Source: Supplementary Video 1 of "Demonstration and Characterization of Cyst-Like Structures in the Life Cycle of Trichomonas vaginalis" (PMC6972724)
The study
The authors ask whether this human urogenital protozoan, usually described only as a trophozoite, also has a cyst-like form. They grow it in axenic culture and follow it by staining, flow cytometry, stress tests, electron microscopy and proteomics.

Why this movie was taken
It goes with the encystation assay, in which log-phase trophozoites are put in fresh TYI-S-33 medium at 37°C and left without a medium change for up to 60 h. This is the 30 h sample. Blue is calcofluor white (CFW), a dye that binds chitin and cellulose; the authors score blue cells as cyst-like structures and unstained cells as trophozoites. Single panel, blue fluorescence over a grey transmitted-light image. Representative images in this assay were taken on a confocal microscope with a 63x objective. Scale bar 10 µm. The frame interval is not given, nor is which of the two isolates was filmed.

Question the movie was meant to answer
At this time in culture, which cells take up CFW, and how do stained and unstained cells compare in shape and movement?

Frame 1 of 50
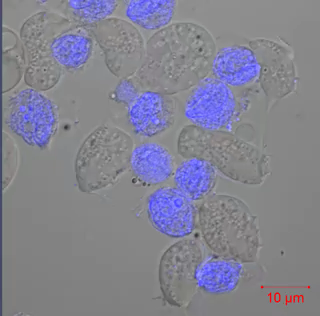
Trichomonas vaginalis is a flagellate that normally lives as a trophozoite: a wall-less cell bounded by a flexible membrane, driven by four anterior flagella and a recurrent flagellum along an undulating membrane, and stiffened by a microtubular axostyle. It ferments nutrients, using hydrogenosomes instead of mitochondria. After 30 h without fresh medium, nutrients have probably fallen and acid built up, and the assay asks whether some cells respond by making a chitin- or cellulose-like coat that binds CFW.

The population is already split. About eleven cells carry CFW; they are mostly compact and rounded, roughly 8–10 µm across. Their unstained neighbours are larger, oval or elongated, and granular, and several have a ruffled or pointed edge where flagella or the undulating membrane may lie. The two kinds touch in clusters, so exposure to the dye alone does not explain the difference.

The label is granular across the cell body rather than confined to a clear wall-like rim. That could be a coat seen face-on, or polysaccharide in vesicles, but dye entering cells with damaged membranes would look similar. One stained cell bears a weakly stained bulge, and another has stained particles beside it, so injury remains possible. Movement will help test this: intact trophozoites should beat and deform.

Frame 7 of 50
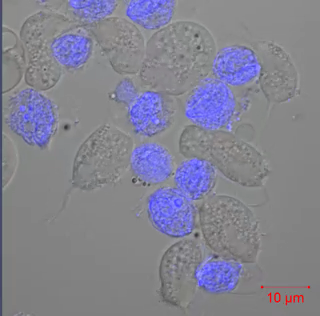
The unstained trophozoites are alive and actively motile, while the CFW-positive cells show no movement. Flagella emerge from the tapered end of the oval trophozoite beside the central stained cells and sweep through different curves from frame to frame. A long flagellum also loops off the end of the elongated one. These strokes are presumably dynein-driven and need ATP, so metabolism continues in these cells despite the aged medium. Their flexible bodies also yield: granules shift inside, and the largest unstained cell draws in its lower flank and becomes rounder. They beat without swimming away, probably held by adhesion to the glass or to neighbours.

The stained cells keep the same outline and internal label pattern, and even the weakly stained bulge and the fine threads beside one cell stay still. CFW uptake therefore goes with immobility, as expected of a walled, quiescent form, but dead or permeabilised cells would be just as still, so motion alone does not settle it.

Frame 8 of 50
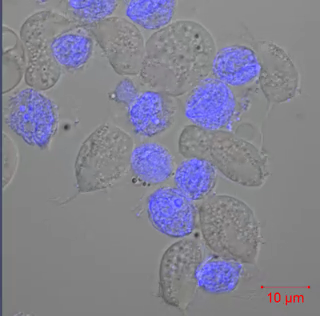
The trophozoites are still spending energy on motility, and in the oval one beside the central stained cells the flagellar beat now moves the cell body. Its flagella swing from trailing downward to reaching sideways, spread into separate threads. The tapered end they emerge from shifts by about 1.5–2 µm toward the stained cells, while the opposite end barely moves. The flagella probably push against the fluid while the far end is held by adhesion, so the cell pivots and bends instead of swimming off. That give fits a body without a rigid wall.

Other unstained cells beat too. The loop below the elongated cell's free end disappears, and a curved thread now rises from that same end toward the short trailing tip of the upper-right trophozoite. This is probably one of the elongated cell's own flagella swung to its other side, though a flagellum of the upper-right cell could overlap it. Threads also fan out by the lowest stained cell, probably from the trophozoite above it.

The CFW-positive cells stay put, and the threads beside one of them keep their shape. If those are its flagella, they have stopped beating, which quiescence or death could explain.

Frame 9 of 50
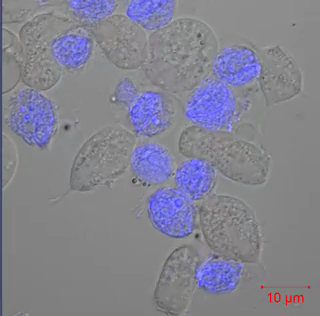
The trophozoites show no trustworthy new behaviour here, because this image appears to be out of order. Every unstained cell takes a new posture in the same step: the oval one beside the central stained cells swings its tapered end outward, the lowest one becomes a blunt oblong about 1–1.5 µm farther from its stained neighbour, and the upper-right one turns angular. Independent cells with separate attachments would not be expected to change together. CFW also drops by about 4–9% in all the stained cells measured at this one step, which fits a view taken after more bleaching rather than loss of the bound polysaccharide. These postures should therefore not be read as sudden reshaping at this moment.

The image is still informative about what the trophozoites can do, since it shows the same cells in other positions: their bodies bend and round up around roughly the same sites, as expected without a rigid wall. The CFW-positive cells keep the same outline and texture in it, so their immobility holds whatever moment it comes from. That still does not distinguish cysts from dead cells.

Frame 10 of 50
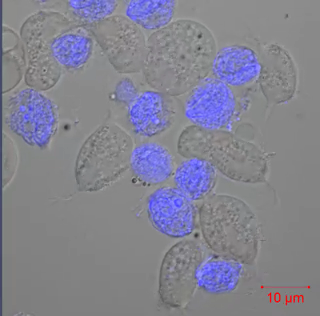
The trophozoites are back in nearly the postures they held before the out-of-order image, so the movement here is mostly in their flagella and not in their bodies. The oval cell beside the central stained cells keeps its tapered lower end in place to within a fraction of a micrometre, with flagella still trailing from it. A fine thread now shows beyond the opposite end. In this species the microtubular axostyle projects from the rear, so the thread may mark its tip, though a stretched adhesion thread could look similar. If it is the axostyle, it gives this cell's front-to-back axis: flagella at one end, the stiff rod's tip at the other.

The elongated cell again curves a flagellum below its free end, and a short projection stands out from that end. The upper-right cell keeps its half-moon outline and its tapered lower end. The lowest trophozoite changes its pointed lower end for a blunter one, a modest deformation that a wall-less body allows.

The CFW-positive cells remain unchanged apart from a slight fade of label, probably bleaching.

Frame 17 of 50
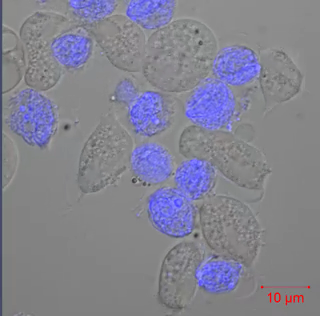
The trophozoites keep working against their anchors, and the fine teeth along some edges now look like undulating membrane in action. At the free end of the elongated cell, short projections rise, flatten and reappear over successive frames while a flagellum swings out and then loops back under the cell. This is probably the recurrent flagellum throwing its membrane fin into waves, though anterior flagella crossing the focal plane could look similar.

The oval cell beside the central stained cells draws its flagella-free end out by about 2 µm into a point, becoming a spindle. An axostyle tip pressing the membrane out, or a stretched attachment, could both do this. Its flagellated end meanwhile blunts, swings briefly outward and returns.

The upper-right trophozoite goes from a smooth half-moon to an angular shape, its free side bulging outward by about 1.5 µm. A CFW-positive speck rides on its lower margin at first, then is lost from view. The dye therefore labels particles at this cell's edge while its body stays unstained, which supports a real difference between cells rather than poor dye access.

A flagellum also arcs around the lowest CFW-positive cell, yet that cell and the other stained cells neither move nor change shape.

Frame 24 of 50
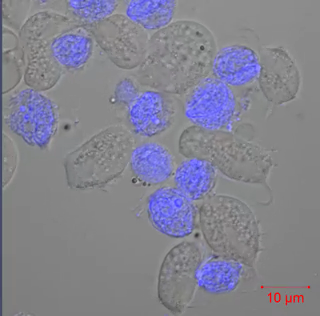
The oval trophozoite beside the central stained cells stops merely rocking and swings its body into a new orientation. Its flagella trail from the lower end until late in the interval, then that end sweeps about 4 µm away from the stained cells and broadens, while the pointed opposite end draws in and rounds off. A stretched attachment letting go or shortening would explain both changes. This weakens my earlier reading of that point as the axostyle tip, although rolling could have hidden a rigid tip.

The largest trophozoite also loses its near-circular outline as its lower flank spreads 1–2 µm toward the stained cells, with a thin, ragged edge. In other work, adherent *T. vaginalis* flattens by actin-driven amoeboid spreading, which is plausible here, but passive settling could look similar.

The CFW-positive cells keep their shape and place. No cell visibly gains or loses label, so the movie shows two coexisting states rather than conversion between them.

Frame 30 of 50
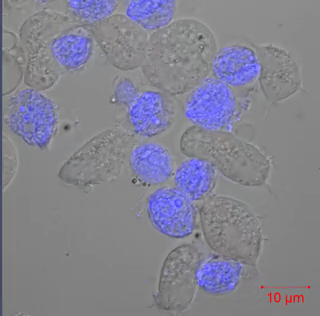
The oval trophozoite beside the central stained cells partly undoes its swing, powered or accompanied by flagella that are still beating. Its free end moves back inward by about 2 µm, roughly half of the earlier outward sweep, and tapers, while long flagella stretch out and sweep from that tip for several frames. The opposite end stays rounded instead of drawing out to a point again, so the cell bends back elastically at one end while keeping some of its new tilt. A changed attachment at the rear would explain that, though rolling could too.

The largest trophozoite's lower margin blurs and its lower-left flank draws back by up to about 1 µm while its dark granules shift. Its earlier spread was thus not stable flattening; retraction of a thin edge or rolling through focus would fit. The trophozoite beside the lowest stained cell also trades its pointed lower end for a blunt one.

In the very last frame all trophozoites change posture in one step, as at frame 9, so that image is probably also out of order and the oval cell's apparent outward jump in it is not counted.

The CFW-positive cells, including the one with the bulge, show neither beating nor deformation. That contrast persists, but still does not separate dormancy from death.

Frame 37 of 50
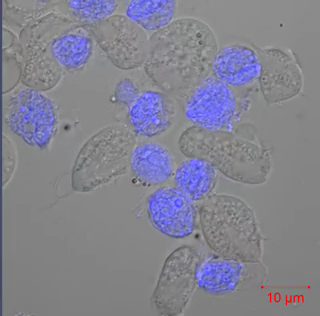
The oval trophozoite beside the central stained cells separates two things that looked linked: its flagella keep beating while its body holds still. Setting aside the out-of-order image at the start, the cell begins this interval as the teardrop it had already become and keeps nearly that posture throughout, its tip staying within about a micrometre, although flagella loop, straighten and trail several micrometres from the tip. Beating alone therefore does not explain its earlier swing of about 4 µm; a sudden slip or re-gripping of an attachment is a likely addition. Dark granules line its flanks in rows. In this species hydrogenosomes line up along the axostyle and costa, so these may be hydrogenosomes, but the label cannot show it.

The elongated trophozoite's flagellum swings above and below its free end, and the upper-right cell raises a smooth fin-like arc along its outer edge, probably undulating membrane. The lowest trophozoite tilts and narrows.

The CFW-positive cells remain motionless, even the lowest one as a neighbour's flagellum arcs around it.

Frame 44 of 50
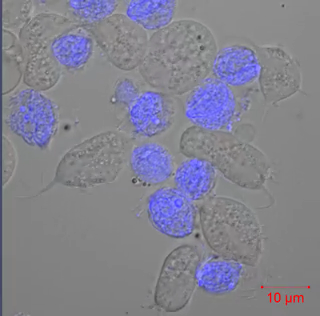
The trophozoites are still pulling against attachments, and the oval one beside the central stained cells now swings like a cell on a hinge. It holds its teardrop posture at first, swings its free end out by about 4 µm, returns the next frame almost to where it started, then swings out again. That repeatability weakens my slip-and-re-grip idea and favours an attachment that persists while the body bends and pivots. In the final swing, flagella trail outward from a beak-like tip in line with the body, as if pulling it forward; the earlier outward swing has a blunt tip, so rolling may contribute. Fine threads near its rear could be adhesive tethers.

The elongated trophozoite's flagellum repeatedly hooks below its free end, while the lowest trophozoite draws in its far end and becomes a smooth oval.

The CFW-positive cells show no comparable movement and no visible label change, so the split between active and immobile cells persists.

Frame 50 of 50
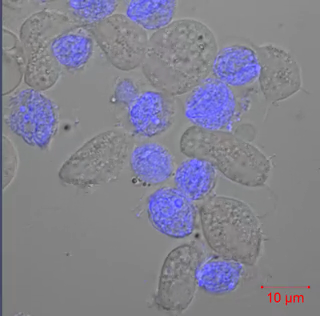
The trophozoites finish the movie still motile and still tethered. The oval one beside the central stained cells jumps inward by about 2-3 µm in one frame, holds, then returns outward over several smaller steps while its flagella curl and trail. It ends as a blunt spindle with only short projections along its lower flank. My suggestion that flagella in line with the body pull it outward is therefore weakened, though they may have left the focal plane. Its rows of dark granules follow the bending flank, so internal organisation seems to flex with the soft body.

The lowest trophozoite narrows again and its smooth lower end turns ragged, while the elongated cell's flagellum changes its hook.

The CFW-positive cells keep their label, outline and position to the end. At 30 h, then, CFW marks compact, immobile cells among larger, deformable, beating trophozoites. This fits cyst-like dormancy, but viability, a wall and recovery to trophozoites need other tests, because dead, permeable cells could look the same.

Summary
*Trichomonas vaginalis* trophozoites are flagellates without a wall, shaped by a microtubular skeleton and powered by dynein-driven flagella. At 30 h without fresh medium, the culture held two states from frame 1: about eleven compact CFW-positive cells among larger, granular unstained trophozoites. From the first frames, flagella swept from the trophozoites, so these cells were still making enough ATP to move despite probable nutrient depletion. Their soft bodies rocked, tapered and rounded around held points, and little net travel followed. The oval cell beside the central stained cells showed this best: it was an oval with one tapered end in frame 8, a spindle in frame 17, swung outward by about 4 µm by frame 24, a teardrop in frame 37 and a tilted blunt spindle in frame 50. Fin-like edges on other cells (frames 17 and 37) were probably undulating membrane. The CFW-positive cells kept their place, outline and label pattern throughout; their label faded by about 10%, as bleaching would explain. No cell visibly converted. Two images are out of order (frame 9 nearly copies frame 36, and frame 30 nearly copies frame 50), so the apparent jumps of all trophozoites there are not behaviour. Intervals in seconds are unknown, so beat rates and speeds cannot be given.

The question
The movie answers this partly. It clearly shows which cells take up CFW: compact, mostly rounded cells about 8–10 µm across, while their larger oval or elongated neighbours stay essentially unstained (all frames, best in frame 1). The movement contrast is also clear. Unstained cells beat flagella and deform, as comparing frames 8, 17, 24, 37 and 50 shows, whereas stained cells do neither. What CFW marks remains open. Granular label across the cell body, without a distinct rim, fits a coat seen face-on, internal polysaccharide or dye entering damaged cells. In other work, rounded, immobile *T. vaginalis* pseudocysts made by iron depletion kept intact membranes for days but lack a true wall [PMC13750659], so stillness need not mean death and does not prove a cyst. One field shows neither formation of these cells nor recovery, so cyst-like dormancy is compatible but unproven.

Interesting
1. Fine threads beside one CFW-positive cell stay fixed from frame 1 to 50. They could be arrested flagella. In other work, trichomonad pseudocysts internalise their flagella [PMC9698047], so external ones would suggest a different or incomplete state, or death. Low confidence; test with tubulin labelling plus a viability dye, then washing into fresh medium.

2. The oval trophozoite swings its free end repeatedly while its other end stays roughly in place (frames 21–50, leaving out frame 30), and holds one posture while its flagella beat (frames 31–40). This suggests a lasting adhesion acting as a hinge. Moderate confidence in the pivoting, low in the mechanism; test with membrane imaging at the glass, and actin or adhesion inhibitors.

3. CFW-positive specks sit on the upper-right trophozoite's edge (frame 1) and over the lowest trophozoite. They may be debris from stained cells, adhered or engulfed, or the trophozoites' own early polysaccharide. Labelled specks also appear free in the medium (frames 47–48), which makes debris plausible. Low confidence; test with z-stacks, endocytosis inhibitors, and mixing CFW-labelled cells with unlabelled ones.

